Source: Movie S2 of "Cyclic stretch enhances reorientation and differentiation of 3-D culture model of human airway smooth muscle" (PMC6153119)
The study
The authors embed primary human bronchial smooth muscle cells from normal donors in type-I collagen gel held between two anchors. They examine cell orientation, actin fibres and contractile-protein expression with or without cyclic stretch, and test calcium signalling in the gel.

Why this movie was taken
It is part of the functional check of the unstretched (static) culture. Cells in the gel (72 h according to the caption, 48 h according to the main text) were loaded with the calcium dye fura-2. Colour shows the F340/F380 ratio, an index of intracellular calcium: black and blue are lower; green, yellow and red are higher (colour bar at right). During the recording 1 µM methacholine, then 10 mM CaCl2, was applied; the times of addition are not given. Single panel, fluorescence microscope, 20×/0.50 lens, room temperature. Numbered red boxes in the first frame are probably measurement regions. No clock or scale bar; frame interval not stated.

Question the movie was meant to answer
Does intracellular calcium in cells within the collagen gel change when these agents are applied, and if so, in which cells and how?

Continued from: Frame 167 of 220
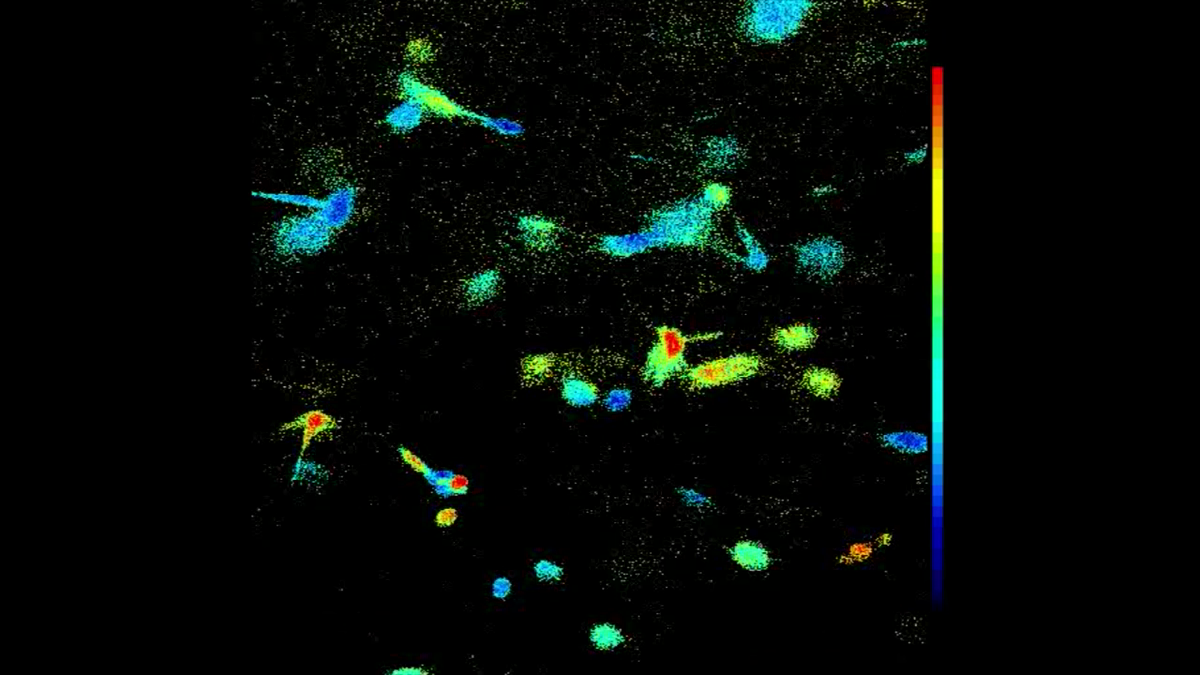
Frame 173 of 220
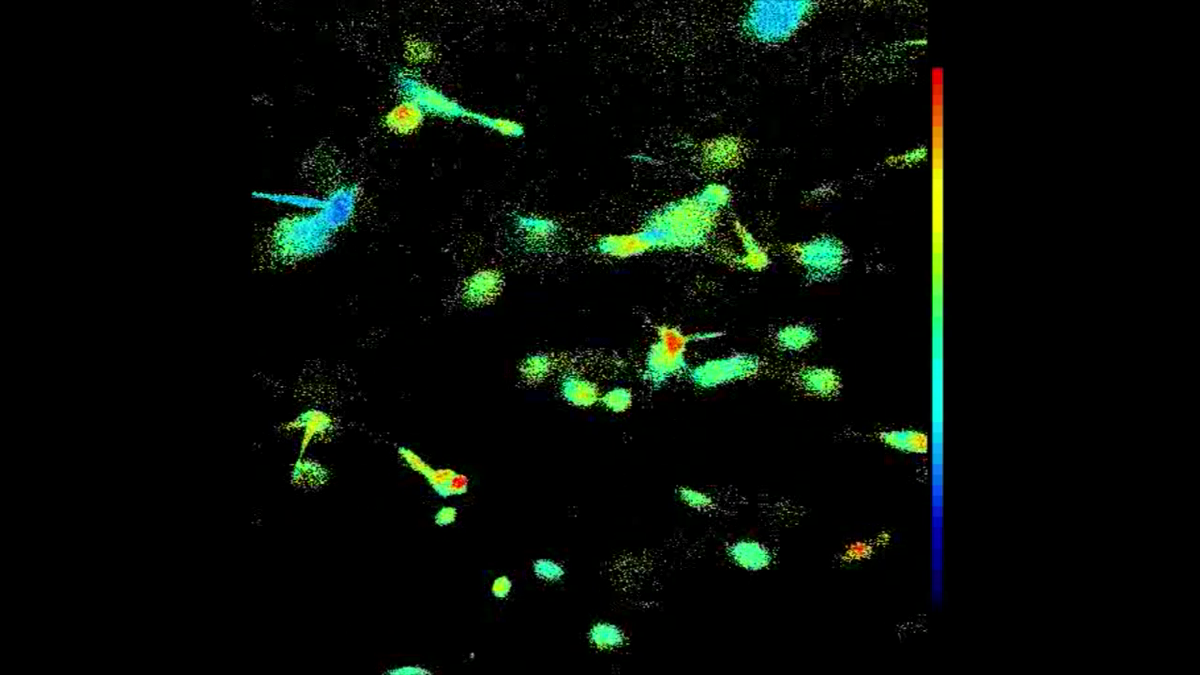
The probable CaCl2 response now recruits most of the late muscle cells, one by one. The tapered end beside the large hazy cell starts at frame 168, the right-edge and V-shaped cells at 169, region 13 near the bottom by 171, the low lobe of the branched group at 171 to 172 and the small body beside the central pair by 173. Several of these were also late in the first wave, so lateness probably reflects a lasting property of each cell or its place in the gel, such as channel number, store filling or depth. Lower cells still tend to lead, but region 13 and the right-edge cell are late for their position, so solution arrival alone would not set the order.

Early responders are already falling: the elongated central cell and the stalked cell drop to middle values, as pumps counter probable entry and store release. The upright cell's hot end only begins to fall near frame 173.

The hazy cell rises after its tapered end, but the stretch between them stays lower, suggesting overlapping cells rather than a smooth wave. The segment of region 14 beside its hot end also joins late, at frame 171, as does the hazy body below region 8. In the left pair only the lower body has begun to rise; the upper cell, the process and the large top cell remain low.

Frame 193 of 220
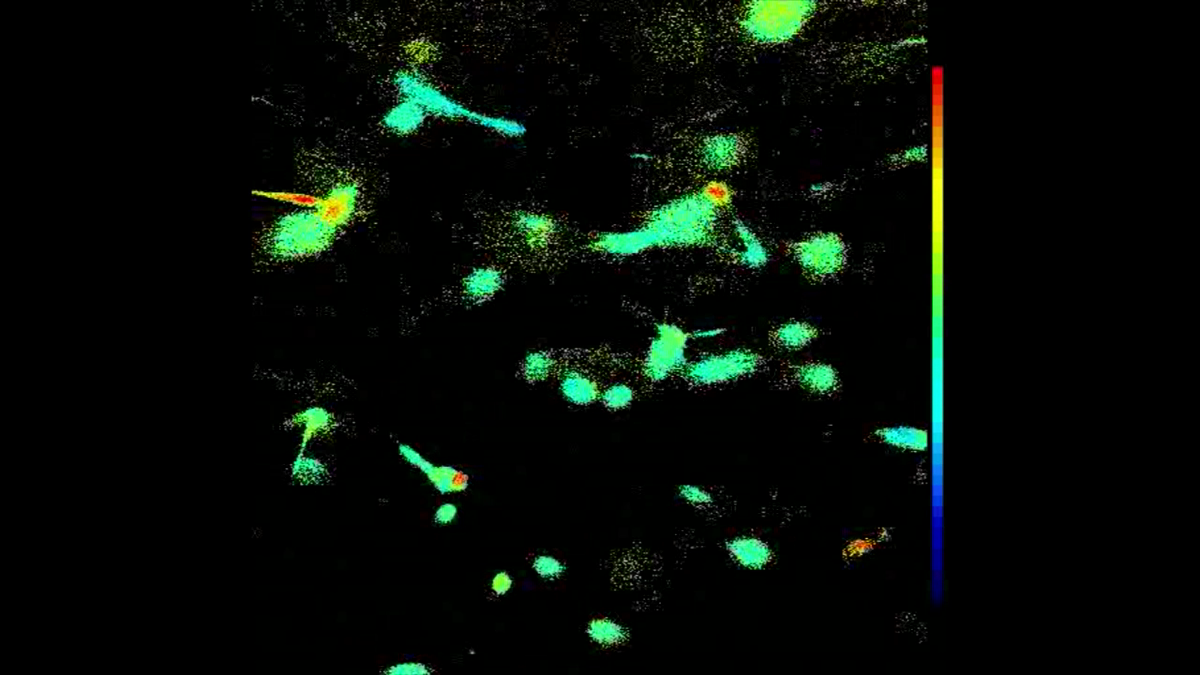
The last slow responders raise their calcium while the rest of the muscle cells recover, so the probable CaCl2 response has now reached nearly every cell. At the left, the process jumps to the top of the scale by frames 175 to 176, the lower body peaks near 180, and the upper cell between them climbs last, by 183 to 186. That order does not fit one wave along a single cell, so separate overlapping cells remain likelier. The large top cell begins rising around frames 181 to 183 and keeps climbing past 190.

Most others, including the upright cell's hot end and the V-shaped cell, drop by frames 180 to 186 and then level off. Continuing entry balanced by pumps could hold that level, unlike the fall to rest after the first wave. Region 15, the bulb beside the hazy cell, edges up earlier but jumps only at frame 184 and stays high as the hazy cell falls, so the two regulate calcium separately.

The cells at the bottom move toward those at the top, while spacing along the other axis barely changes: a shortening of about 0.8% since frame 122 at the start of this interval and 1.3% at its end. Contraction of the gel by its cells is one explanation; gel shrinkage or tilt after adding salt are others.

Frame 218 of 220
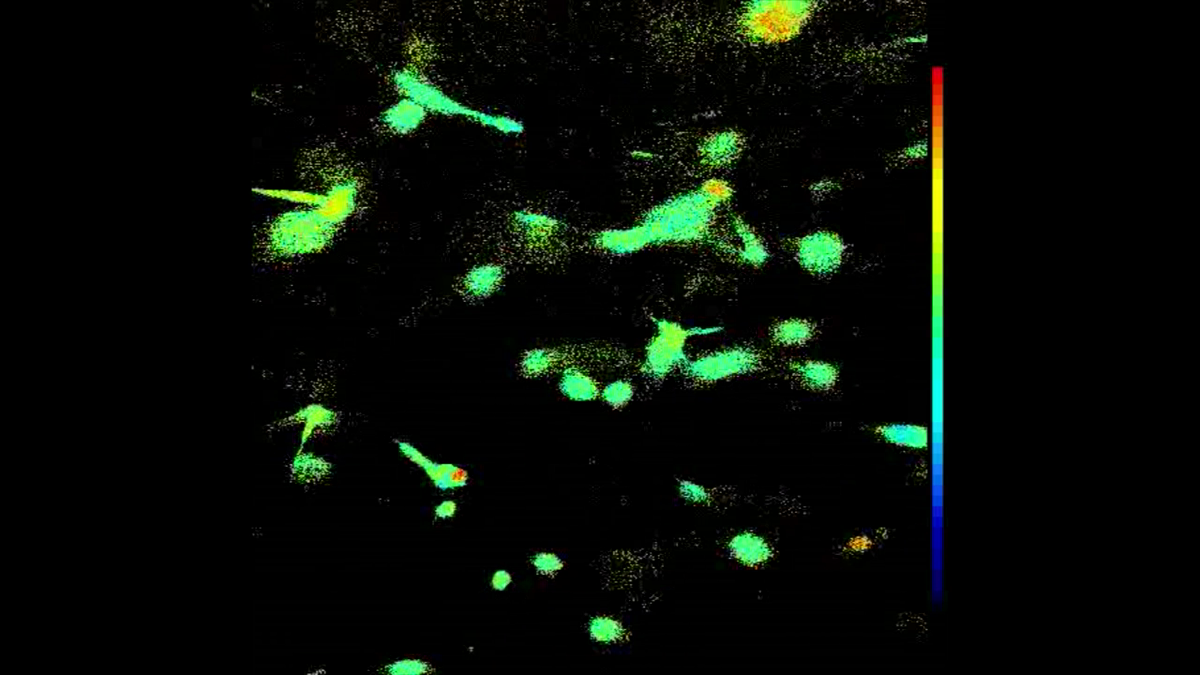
The muscle cells settle onto a raised calcium plateau instead of returning to rest as they did after the first wave. The central pair, the branched group and most round cells hold a middle fura-2 ratio or creep slightly higher, without new spikes. Steady entry through store-operated or receptor-operated channels, matched by pumping, would explain this and supports a CaCl2 response. The slow, shared creep could include a background shift, so the plateau's exact height is uncertain.

Individual cells still differ. The left process clears gradually from a high value and the upper cell it touches eases slightly, while the large top cell keeps climbing, mostly after frame 205, so its entry still exceeds removal. The right-edge cell stays lowest. Region 15 eases only slightly from its peak, and the hot end of region 14 remains among the highest.

The one-axis drawing together of the cells slows, reaching about 1.5% since frame 122. Sustained calcium could keep the muscle pulling on the gel, but gel shrinkage would look the same. Shortening of single cells cannot be judged, because their visible outlines grow and shrink with the signal.

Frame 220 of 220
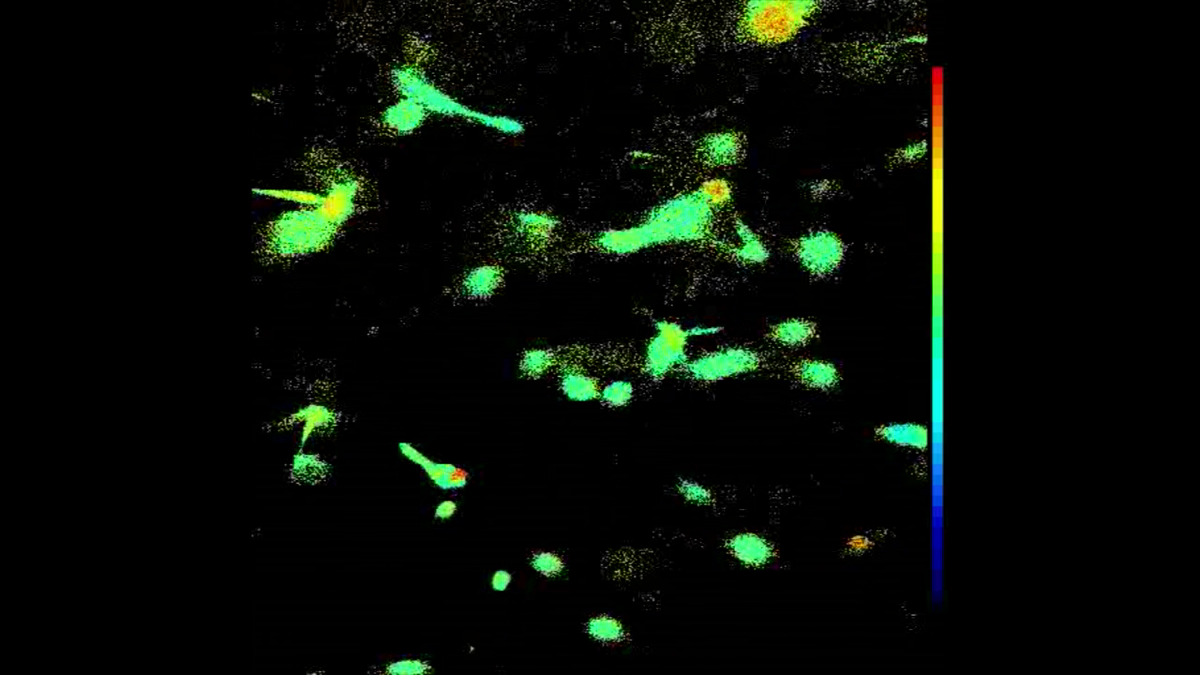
The muscle cells hold the raised calcium plateau to the end of the recording, and no cell changes by more than frame-to-frame flicker. The central pair, the branched group and most round cells keep a middle fura-2 ratio. The large top cell, region 15 and the left-hand process stay higher, and the right-edge cell stays lowest, so each cell still balances probable entry against pumping at its own level.

Taken together, nearly all cells in the gel raised calcium twice: first in a wave that fell back close to rest, then in one that settled above it. Region 15 belongs among the responders, because it rose in both waves from its middle resting ratio. This fits store release by methacholine followed by entry after CaCl2, but without addition times or blockers neither the trigger nor the source is proven. The hot end in region 14 and the body near region 9 stayed high in both waves, so they are poor evidence of either response.

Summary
Airway smooth muscle cells hold cytosolic calcium low by pumping, and raise it by releasing sarcoplasmic-reticulum stores and admitting external calcium. Most cells began at rest, while the cell in region 17 fired alone three times, at frames 20–24, 62–65 and 70–73. At frame 80 the gel appears to have been jolted for one frame, and from frames 82 to 88 most cells raised their fura-2 ratio, each in its own time, probably through methacholine, M3 receptors and IP3-driven release. Many reached a second crest around frames 93–96, but pumping returned most close to rest by about frame 113, and they stayed quiet past frame 150. A second wave began around frames 156–164, recruited most cells by 173 and the slowest by about 186 or later. This time the cells settled on a raised plateau that lasted to frame 220, as expected if entry after CaCl2 balanced removal.

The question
Yes, calcium changes in nearly all visible cells, but the movie answers only partly because addition times are missing. The jolt at frame 80, two or three frames before the rise, may mark the methacholine addition; no such mark precedes the second wave. Frames 82–88 show the cell-by-cell onset of a transient rise that fits methacholine, and frame 122 shows recovery. Frames 156–193 show a second, staggered rise, and frame 220 its plateau, fitting CaCl2. The large top cell responds weakly and late, and the left-hand group responds strongly but late in the second wave. Region 15 responds in both waves from a middle resting ratio. The body near region 9 and the hot end in region 14 stay high and reveal little. Unequal timing rules out a purely optical cause, but a background shift could alter the plateau's height. Store release and entry are not separated: high external calcium could also release stores through the calcium-sensing receptor of airway smooth muscle (PMC8006428). There is no vehicle control.

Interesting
The gel itself may contract. Cells shift little and almost uniformly through frame 150, then those at the bottom move toward those at the top, about 1.5% shortening along one axis by frame 220 with almost none along the other. It starts around frames 151–160, close to the second wave's onset, and no comparable change accompanies the first. Stage drift or a focus-related change of scale would not give this, but tilt or gel shrinkage after adding salt could. I am moderately sure of the strain, and unsure it is muscle force. Beads, a force sensor, blebbistatin and a cell-free gel given CaCl2 would test it.

Cells tend to keep their rank in both waves: the right-edge and V-shaped cells, the low lobe of the branched group and the large top cell are late each time. Lasting differences in stores, channels or depth could explain this. Lower cells also tend to lead in the second wave but not the first, so solution arrival may add to it. I am fairly confident of the pattern; repeated doses with depth imaging would test the cause.

Region 17 fired three times before the first wave without recruiting its neighbours. It may be a spontaneously active, weakly coupled cell; spontaneous oscillations that need external calcium are known in cultured human airway smooth muscle (PMC4190647). I am confident of the transients, less so that no agonist was present; long agonist-free recordings and store or entry blockers would help.

